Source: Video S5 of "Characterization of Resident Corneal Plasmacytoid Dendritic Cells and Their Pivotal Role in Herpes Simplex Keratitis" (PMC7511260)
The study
The authors look for pDCs in mouse and human corneas, describe their form, location and movement, and test what they do in sterile inflammation and in herpes simplex virus 1 infection of the mouse cornea.

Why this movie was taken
It is one of a set comparing pDC movement in naïve corneas, after thermal cautery, after suture placement and after virus inoculation. This one is a DPE-GFP × RAG-1−/− mouse cornea 7 days after three 11-0 nylon sutures were placed in the paracentral stroma, a model of chronic inflammation. Green is GFP, expressed selectively by pDCs in this strain; blue is collagen (second-harmonic signal), used to outline the stroma. Multiphoton z stacks (880 nm excitation, 3 µm steps, at least 130 µm deep) were taken every 60 s for at least 30 min and shown as maximum-intensity projections. The text calls this imaging intravital, while the methods mention freshly excised corneas. A title card opens the movie. Scale bar 100 µm; a clock and a 'Time' colour bar are printed, and the clock reads 0:37:22 at the end.

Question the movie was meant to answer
Do GFP+ cells move in the sutured cornea, and if so how far, how fast and in what directions?

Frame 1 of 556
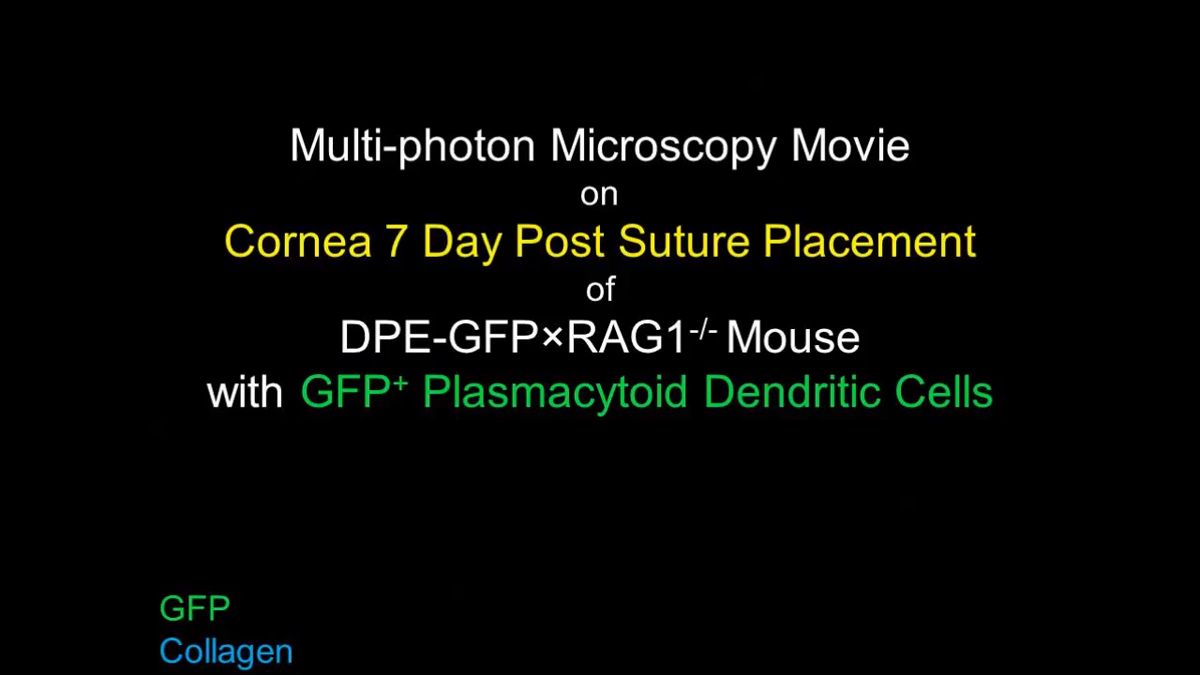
The system is a mouse cornea a week into chronic sterile inflammation, but this opening frame is only a title card, so no cell or collagen is visible yet and the cells' behaviour cannot be judged.

A healthy cornea is a transparent, normally avascular tissue: an epithelium covers a stroma of tightly ordered collagen lamellae, with keratocytes and resident immune cells among them. Collagen generates its own second-harmonic signal, so it will outline the stroma without a stain. pDCs are innate sentinels, known elsewhere for sensing nucleic acids through TLR7 and TLR9 and releasing type I interferon. In DPE-GFP mice, CD4 regulatory elements drive GFP in T cells as well as pDCs; RAG-1 loss removes mature T and B cells, leaving GFP selective for pDCs. It also means any motility seen here occurs without adaptive lymphocytes.

The three nylon sutures injure the stroma and remain as a foreign body. In other work, such sutures sustain cytokine and chemokine release, recruit leukocytes and induce vessel ingrowth. The experiment asks whether pDCs in this setting crawl or stay put, how fast, and whether they share a direction, as a guidance gradient might impose, or wander as if searching.

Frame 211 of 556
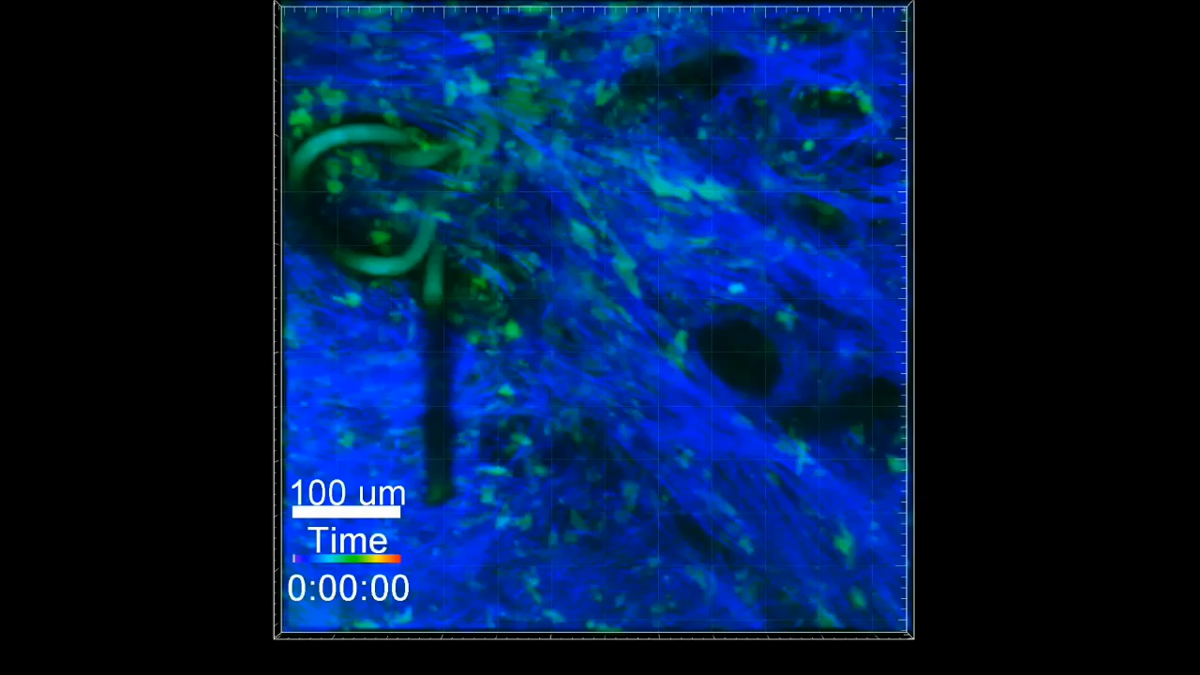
A week into chronic suture inflammation, GFP+ pDCs are spread through a visibly disturbed stroma. Because the clock reads zero, this is a starting distribution and says nothing yet about movement. Many compact GFP+ bodies, some clustered, lie within and beside the curved strand, which by its form and roughly 15 µm width is almost certainly the 11-0 nylon suture; it probably glows by its own fluorescence rather than GFP. Other cells lie well away from it, so pDCs are not confined to the foreign body. Local recruitment by suture-induced chemokines would fit the clusters, but so would division or retention.

The collagen is bundled into oblique bands running away from the suture, probably reflecting tension or remodelling. It is missing along a straight shaft that is probably a suture segment displacing or shadowing the matrix, and in rounded gaps that could be edema, cell infiltrates, vessels or folds. The depth projection cannot show whether cells touch the suture or merely lie above or below it.

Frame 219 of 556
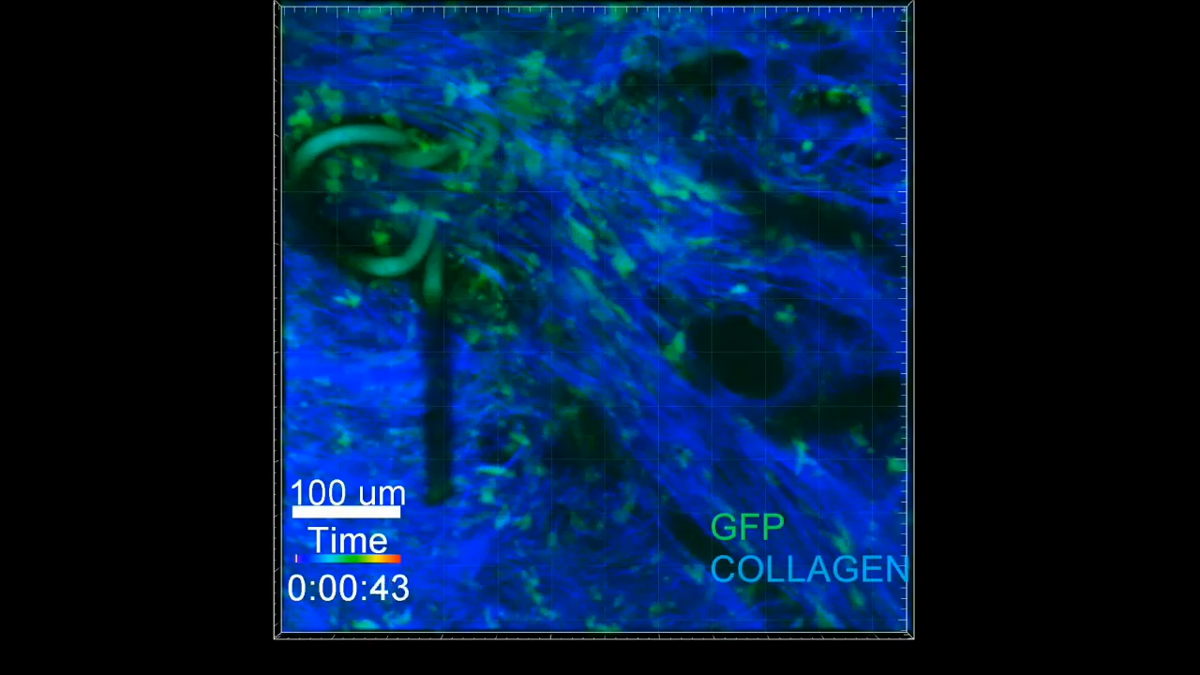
The stroma appears to change within 43 seconds, but this is probably a shift in the depth being sampled rather than matrix remodelling. Collagen signal disappears from a broad band above the large oval gap in a single step, the gap itself widens, and a new signal-poor patch opens below the suture region. Degrading or rebuilding that much collagen should take hours to days; slight swelling or axial movement of the tissue would do it at once. The gap outlines seen earlier therefore depend partly on depth and are not fixed tissue boundaries.

The suture and several GFP+ pDCs, including the one at the edge of the oval gap, hold nearly the same lateral positions, so there is no large sideways drift. Among the elongated pDCs along the collagen bands, some fade while others brighten or appear, which could be cells moving but fits the depth change equally well. No convincing migration is visible yet, and 43 seconds is too short to call these cells sessile.

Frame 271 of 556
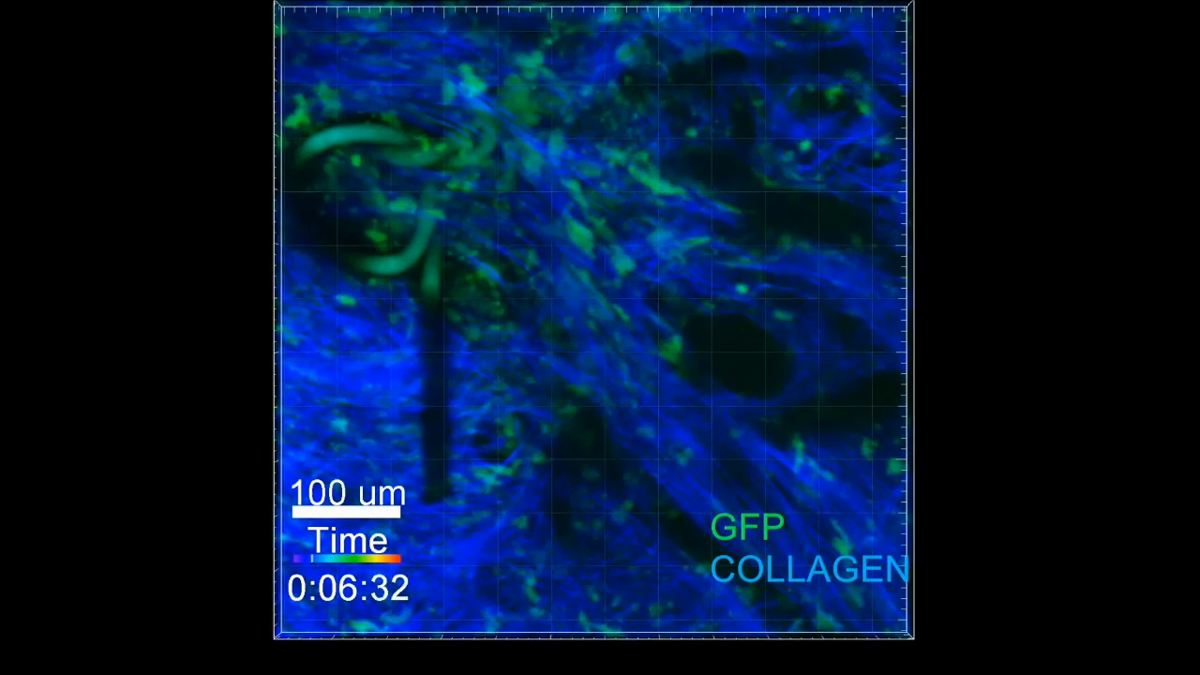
Most pDCs that can be followed hold their ground over almost six minutes, but at least one is crawling. Among the oblique collagen bands on the suture side of the oval gap, a pDC creeps about 20 µm along the fibres, roughly 3–4 µm/min, toward a neighbour that stays put. The surrounding tissue shifts by only about 2 µm, so this is migration, slow and steady, probably threading between lamellae. The cell at the gap's edge, the branched cell in the collagen bands beyond the gap and the small bright body near the gap's suture-facing margin stay within roughly a cell width of where they were, probably anchored by adhesion or confined by matrix. The branched cell's body is fixed while its oblique arm lengthens by about 10 µm along the fibres, which could be protrusion or a second cell lying across it. On the gap's other margin a pDC gradually flattens in place and loses a side lobe in the last minute, possibly a real shape change.

That last loss coincides with another dimming of collagen and a widening of the gap. The gap had narrowed again in the meantime, and such reversibility strengthens the view that sampling depth fluctuates rather than matrix being lost. The brightening and fading of the pDC cluster among the bands therefore cannot be read as arrival or departure. The crawler heads away from the suture, so no shared attraction is evident.

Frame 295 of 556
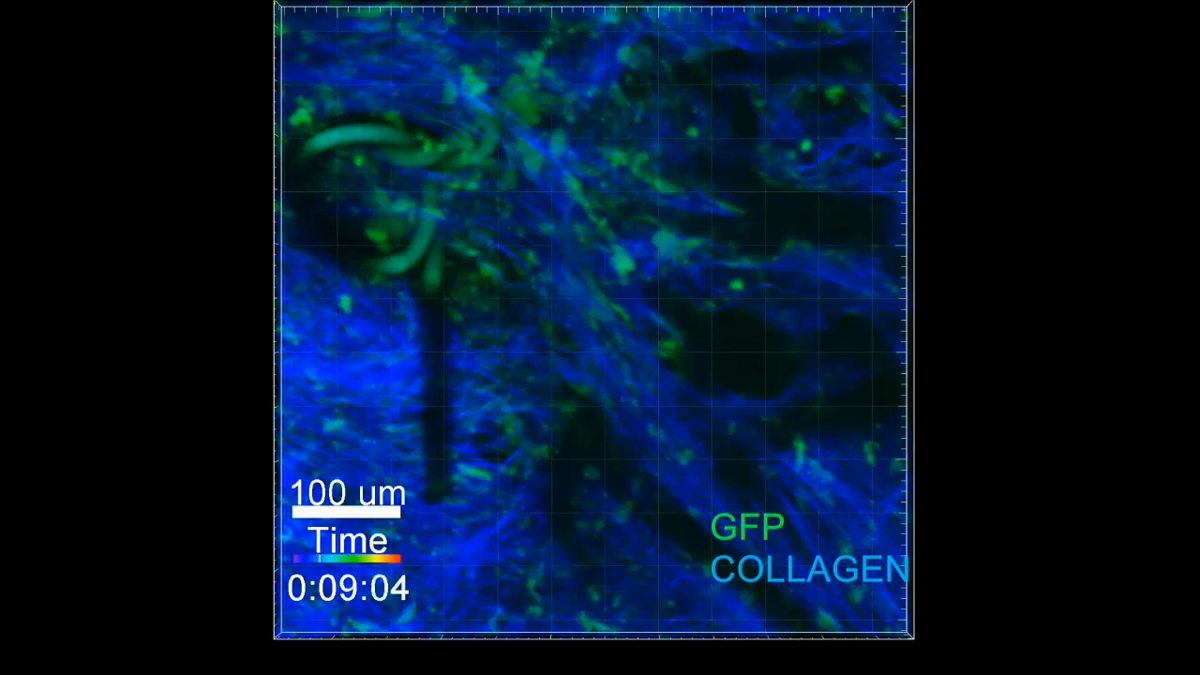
Most pDCs remain in place for another two and a half minutes, including the cell at the edge of the oval gap, while a few are active. The pDC creeping along the oblique bands keeps its slow pace, about 3–4 µm/min, toward its stationary neighbour. The small bright body near the gap's suture-facing margin, elongated at first, draws into a compact, rounder form and shifts about 7 µm, just under 3 µm/min. Most of this happens while the gap and its neighbours look stable, so a real contraction or retraction of the cell, probably driven by actomyosin, is more likely than tissue drift, though tumbling or partial tilt within the depth projection could look similar. Beyond the gap, the branched cell's body stays fixed while its oblique arm broadens and begins to part from it; that arm was probably a second pDC lying across it, so the cell is less branched than it looked.

In the final step, collagen dims across the stroma beyond the suture, the gap's margins fade, and the flattened pDC beside it and parts of the pDC cluster among the bands dim together. Such simultaneous loss again points to sampling depth, not to cells leaving.

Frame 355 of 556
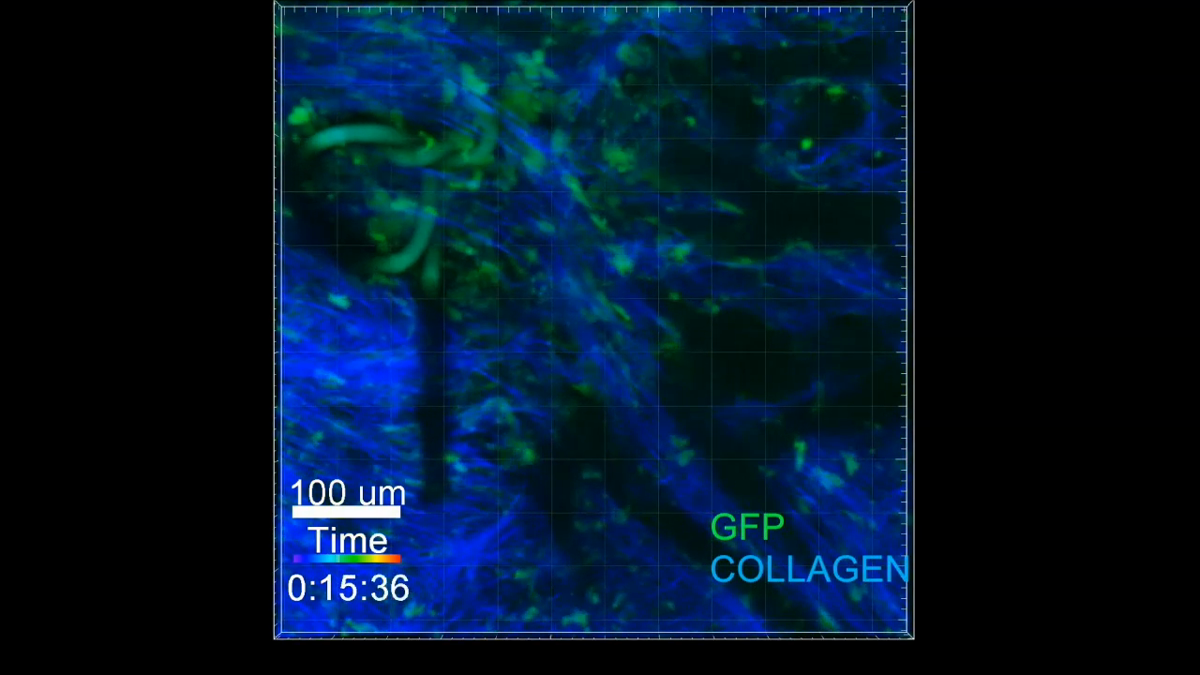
Two pDCs are now clearly crawling. The small body near the oval gap, compact at 9:04, stretches into a bean and then a thin, curved form while moving steadily along one diagonal to the gap's suture-facing margin. It covers about 28 µm in just over four minutes, roughly 6–7 µm/min. Its tip reaches a dimmer GFP+ body already sitting on the margin, its rear draws in behind, and it nearly stops from 13:25. Stretching together with displacement suggests amoeboid crawling, probably driven by actin protrusion and rear contraction. The second, in the oblique bands, stretches along the fibres, reaches its stationary neighbour by about 10:50, then broadens and stays beside it. Whether either meeting is true contact cannot be told in projection.

A third pDC edges about 17 µm toward the straight shaft at roughly 3 µm/min, while the shaft shifts by only 1–2 µm. Neighbours such as the cell at the gap's edge stay put, so tissue drift cannot explain these moves. The three paths differ, so a single chemokine gradient is unproven, and most followed pDCs are still stationary. The collagen loss at 15:36 again suggests a depth shift, and the small round GFP+ body appearing abruptly beside the stalled cell may have come from another depth.

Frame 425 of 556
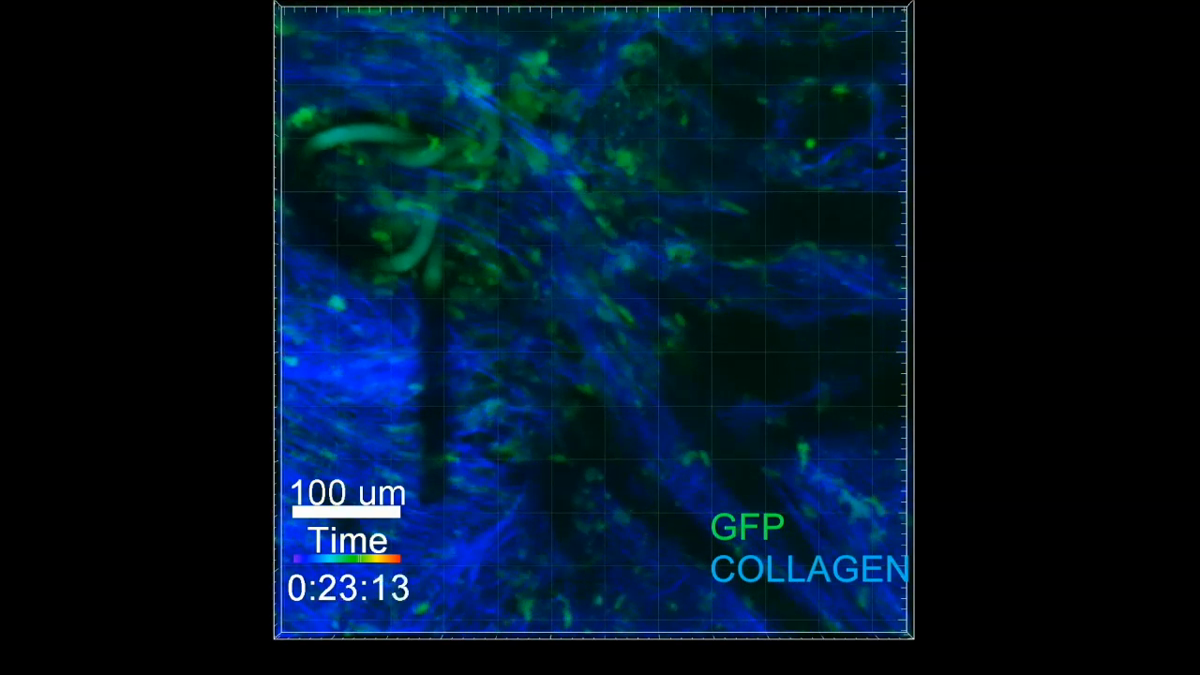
Several pDCs now migrate at once, and in different ways. Beyond the oval gap, beside the fixed branched cell, a broad pDC lying along the collagen fibres advances 35–40 µm along them between 16:41 and 23:13, roughly 6 µm/min. A slender pDC next to it stretches to about 40 µm, reaches its leading side by about 19:00 and then draws in its tail, so by 23:13 the two form one overlapping mass. Long protrusion followed by tail retraction is crawling, and the shared axis suggests that fibres channel it. The branched cell shifts only about 3 µm, which rules out tissue drift.

The small round pDC that appeared near the gap first drifts about 17 µm away from it, pauses, then reverses at 20:19 and runs about 28 µm toward the gap-edge cell in just over two minutes, roughly 13 µm/min, before slowing. Beside the straight shaft, another pDC stretches out of a cluster and moves about 25 µm into the collagen-poor zone by 22:07, 4–5 µm/min, dimming as it goes, while the pDC that had edged up to the shaft halts at its margin. Most other pDCs remain stationary, though one near the shaft becomes rounder in place. Motility is intermittent and cell-specific, and the paths share no direction toward the suture. Collagen signal sinks to its lowest at 19:57 and partly returns, again most likely through sampling depth.

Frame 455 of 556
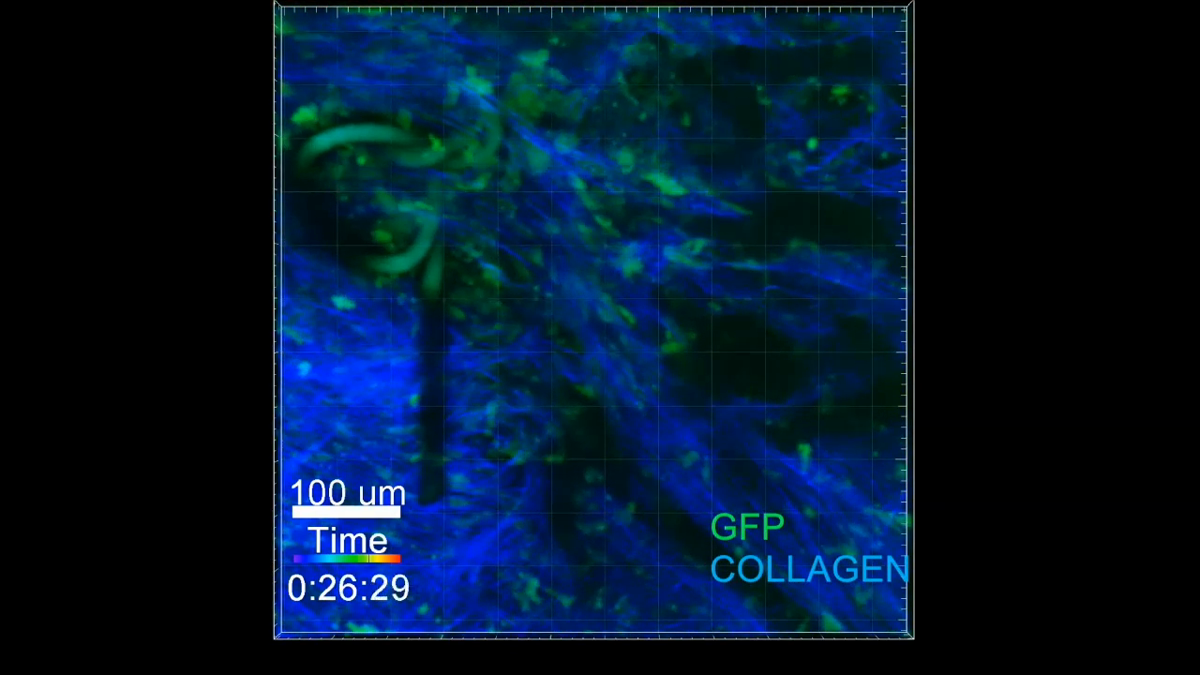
Most pDCs remain anchored for another three minutes, while the moving ones mostly continue their runs. The overlapping pair beyond the oval gap slides about 20 µm farther along the collagen fibres, roughly 7 µm/min, until it reaches the edge of the field. The small round pDC that had been running toward the gap-edge cell covers its last 10–15 µm, touches that cell in projection by about 24:40 and stays as a small lobe on its side. The gap-edge cell itself dims at 23:13 together with the collagen and recovers in place, so its brightening is a depth effect. In the oblique bands, one of two adjoining pDCs begins to stretch and slide off its stationary partner, so such pairings can be temporary.

In the dense collagen across the straight shaft, one pDC shifts about 12 µm toward the shaft, roughly 4 µm/min, and another slides about 11 µm along the shaft's margin. The shaft moves only about 1 µm, so slow crawling is likely, though local tissue slip is possible.

The large GFP+ body that appears among the bands at 26:29 does so in a single step as collagen brightens around it, so it probably came into sampling depth rather than arriving.

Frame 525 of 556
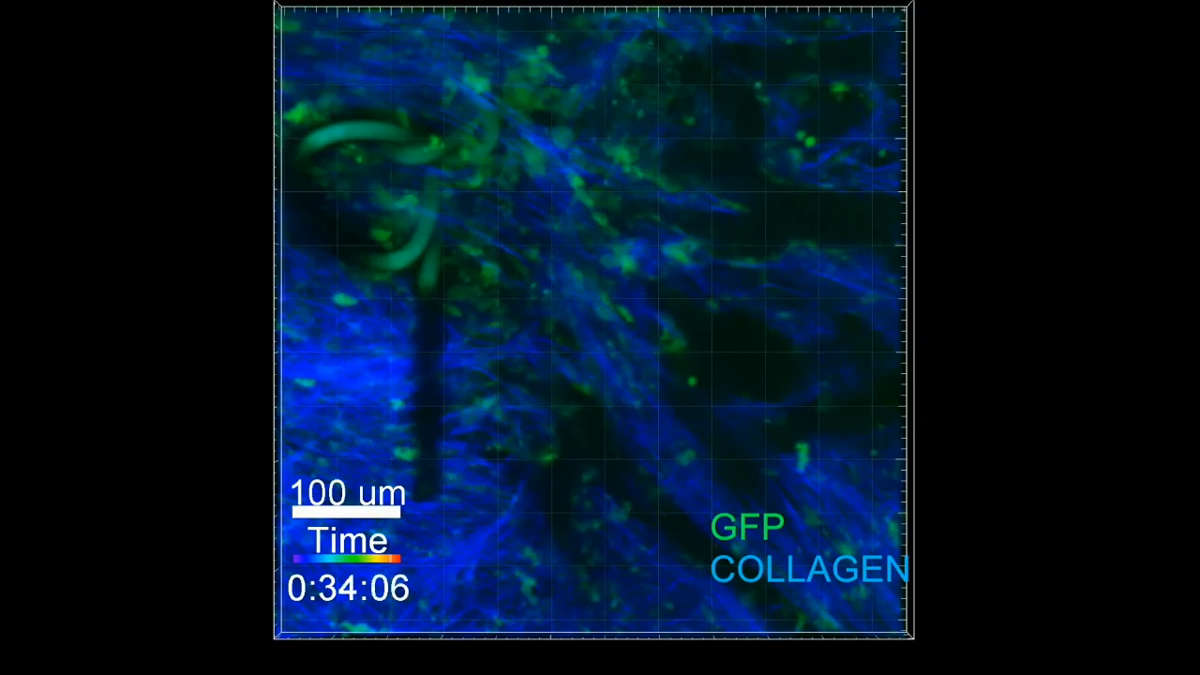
Most pDCs stay anchored for another seven and a half minutes, but four make clear moves. The longest belongs to the pDC sliding off its partner in the oblique bands: it is separate by 27:34 and travels nearly 50 µm across the bands toward the collagen-poor zone, a steady 6–7 µm/min, while the partner stays put. The fastest belongs to a small round pDC that appears among fibres at 30:28, probably rising into sampling depth, and runs about 33 µm into the oval gap's margin by 32:39, roughly 15 µm/min, then stops dead. Less collagen may offer less resistance there.

In the collagen patch farthest from the suture, a second round GFP+ body appears abruptly at 28:18, lingers 20–25 µm from a stationary round pDC, then from about 32 minutes closes to 11 µm by 34:06. Because it was separate first, approach fits better than division, but the projection cannot prove contact.

In the dense collagen across the straight shaft, the pDC that had moved toward the shaft backs away by about 14 µm, then returns the same way after 31:12, as if probing along the fibres. The large body among the bands brightens and fades with nearby collagen, supporting a depth effect. GFP+ bodies newly visible along the shaft's margin by about 30:00 could be arrivals or the same effect. Move-and-pause motility continues without a shared direction.

